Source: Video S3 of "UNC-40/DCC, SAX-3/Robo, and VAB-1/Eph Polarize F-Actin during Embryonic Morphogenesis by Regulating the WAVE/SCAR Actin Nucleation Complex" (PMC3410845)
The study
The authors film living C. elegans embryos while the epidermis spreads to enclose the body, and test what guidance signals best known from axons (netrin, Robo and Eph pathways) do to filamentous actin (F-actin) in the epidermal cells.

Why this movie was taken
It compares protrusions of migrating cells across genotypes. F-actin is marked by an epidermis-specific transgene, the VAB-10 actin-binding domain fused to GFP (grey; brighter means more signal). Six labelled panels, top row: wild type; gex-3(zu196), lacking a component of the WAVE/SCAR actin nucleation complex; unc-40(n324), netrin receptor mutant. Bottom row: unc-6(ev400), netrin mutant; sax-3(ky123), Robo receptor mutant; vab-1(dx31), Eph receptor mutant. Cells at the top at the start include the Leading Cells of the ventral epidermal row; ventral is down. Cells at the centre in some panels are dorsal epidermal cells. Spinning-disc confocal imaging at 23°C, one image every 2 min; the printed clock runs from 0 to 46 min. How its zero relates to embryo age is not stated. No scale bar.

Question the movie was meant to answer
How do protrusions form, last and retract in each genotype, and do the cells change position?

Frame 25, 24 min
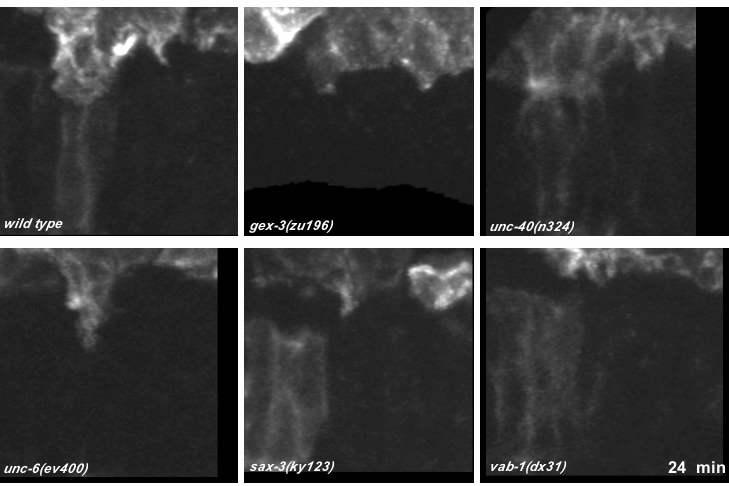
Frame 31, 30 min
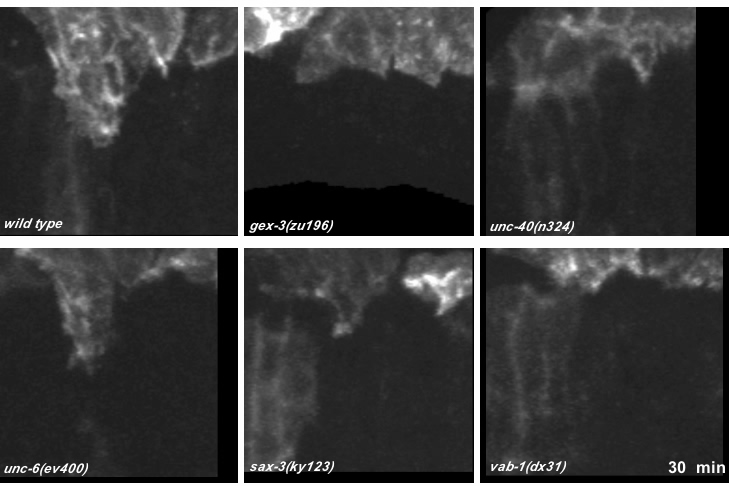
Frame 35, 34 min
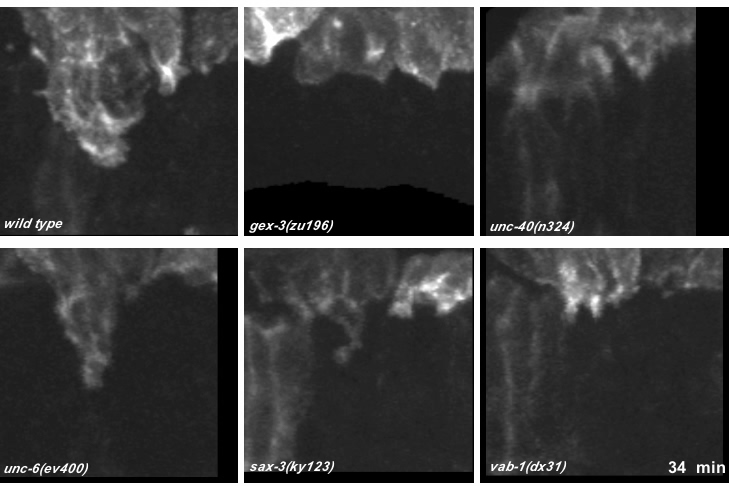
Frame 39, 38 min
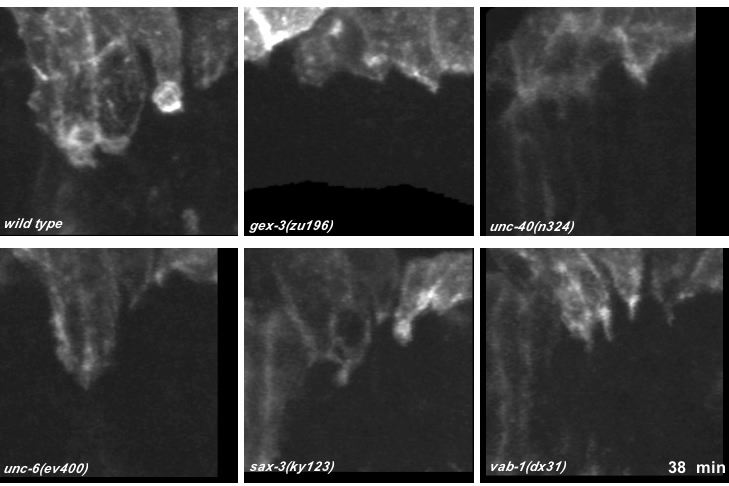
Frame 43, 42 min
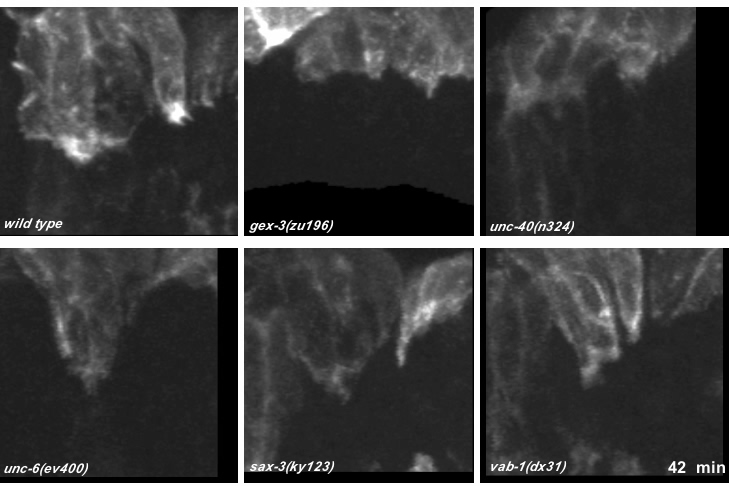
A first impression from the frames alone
Wild-type F-actin repeatedly forms a ring, compacts into a focus, then diverges: one disappears, another sprouts a fork. Seen: the structure beside the leading protrusion at 22 min has a bright rim and darker centre, compacts by 24 min and is gone by 26 min. The neighbour's process makes a rounded rimmed end at 36-38 min, a compact focus at 40 min and a forked tip at 42 min. The order repeats in two places, each over a few minutes. Known: F-actin rings occur in podosome-like adhesions, macropinocytic cups and folded ruffles. Inference: the ring could be a transient decision structure in which a process tests the substrate, then either disassembles or renews protrusion. The notes describe the rings but do not link the 22 min structure to the same sequence. With one image every 2 min, two unrelated structures could look alike.

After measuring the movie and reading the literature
Brief actin rings in migrating worm skin cells
As skin cells spread over a worm embryo, bright rings or cups of actin appear for a few minutes at their edges; what makes them is untested, but the shapes fit a cell swallowing a dead neighbour, or a bleb being pulled back in, better than a probe deciding whether to advance.

No corpse or membrane marker exists in these movies, so the cause of the rings is untested. What follows separates what is seen from what is inferred.

Seen. In the wild-type embryo, ventral epidermal cells twice show a bright rounded actin structure. The first, at 22 min, is a lopsided cup beside the main protrusion; it is a solid bar at 24 min and gone by 26 min. The second sits on the tip of the neighbouring process. Each state is one image, because the file doubles every frame.

The claimed order holds at 1 of 2 sites. At the second, a focus is present first (30-32 min). A dim bulb then extends past it (34-36 min) without an enriched outer rim, while actin caps its base. At 38 min actin surrounds the bulb; at 40 min it is a compact crescent and the tip has not advanced. The tip is farther on at 42 min with a fork, but the fork is one image; a focus returns at 44 min, and the tip is plain and tapered at 46 min. At the first site the edge is held back briefly in places, then moves on by 28 min. The contrast between disassembly and renewal, on which the "decision" idea rests, is therefore not supported.

Three similar objects occur in Video S2, two in wild type and one in vab-1; none is followed by a fork. These are identified by eye: two automatic ring searches failed.

Inferred. Two ordinary mechanisms fit better. One is clearance of dead cells. Ventral hypodermal cells engulf three identified dying cells soon after enclosure starts, and one marker lights the new phagosome for 2-4 min (also 33). An actin regulator surrounds corpses engulfed by epidermal cells. Timing and cup shapes fit; a dark spot inside the process at 42-46 min fits weakly, since it is unresolved at 40 min and a similar one is present at 38 min. The other is a bleb: actin-poor bulb, cortex, contraction; this matches the second site closely but only 1 of 5 objects. I put engulfment at about 45% for at least one site and bleb at about 30%.

The paper prints the first structure in Figure 3 without marking it, has no words for engulfment or corpses, and notes that 2-min sampling cannot resolve rapid actin changes.

The deciding test is imaging every few seconds with membrane and corpse markers, and in ced-3 embryos, which lack most deaths: engulfment rings should disappear, blebs should stay.

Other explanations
1. BLEB re-coated with cortex and pulled back (about 30% overall; the better reading for site B alone). FOR: at 34-36 min a dim bulb without a distal rim sits beyond a bright basal cap; at 38 min a rim all round; at 40 min collapse with no net advance, the described bleb sequence (PMC3989058). AGAINST: full sequence in 1 of 5 objects; 2-min sampling; about 6 min long; site A's lobe at 20 min already has actin; no membrane marker.
2. FOLDED or curled lamella, or overlapping cells, in an image that may be projected (about 15%). FOR: the 22-min crescent lies at a concave junction, its upper rim weak. AGAINST: at B the 38-min rim is closed and at a free tip.
3. Substrate-testing DECISION structure or podosome-like adhesion, as the first reader proposed (under 5%). FOR: the two sites end differently; B's tip ends farther on. AGAINST: B's focus precedes its ring; fork in 1 of 5 and for one image; the edge at A moves on; nothing reports adhesion. A test needs many rings scored at seconds; it cannot be run here.
4. Display artefact alone (under 2%). Saturation hides internal detail, but the shapes change consistently over several distinct images.
The small remainder is other causes.

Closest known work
Nearest: PMC6107108 (opened): ventral hypodermal cells engulf C1-C3 during ventral enclosure; GFP::RAB-35 burst of 2-4 min on the new phagosome. Same kind of cell, stage and duration; differs in marker and has identified corpses. Left as new if engulfment is right: only an F-actin view of it in five objects.
PMC8769646 (opened): same corpses and engulfing cells, about 330 min after first cleavage; no F-actin ring in the passages read.
PMC2045632 (opened): UNC-34/Ena::GFP surrounds apoptotic cells engulfed by epidermal cells (their Fig S6, not seen); an actin regulator, not F-actin.
PMC3656144 (opened): GFP::ACT-1 and GFP::Moesin encircle germ-cell corpses; actin ring, different tissue.
PMC3989058 (opened): bleb life cycle in migrating cells; same order as site B, not worm epidermis.
PMC7710025 (opened): F-actin protrusions and retractions of leading cells; no ring in the passages read.
PMC13072950 (opened): 2026 review; no bleb or engulfment ring in the enclosure passages read.

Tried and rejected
Hole detector: missed the visible rings, so its negatives were discarded. Radial ring score: its top hits in all genotypes are ordinary cell outlines; site A's ring is not in the wild-type top five and site B's 38-min ring is only fifth. No genotype comparison is made. Intensities in S2 were not measured because its colour table is not monotonic in mean brightness. Other bright blobs exist that were not shown to be rings (gex-3 at 2 min, vab-1 at 42-46 min), so a bright focus alone is not diagnostic. Repeated-frame check: pairs only. Exact scale was not recoverable. A search for blebbing in worm ventral enclosure found no report.

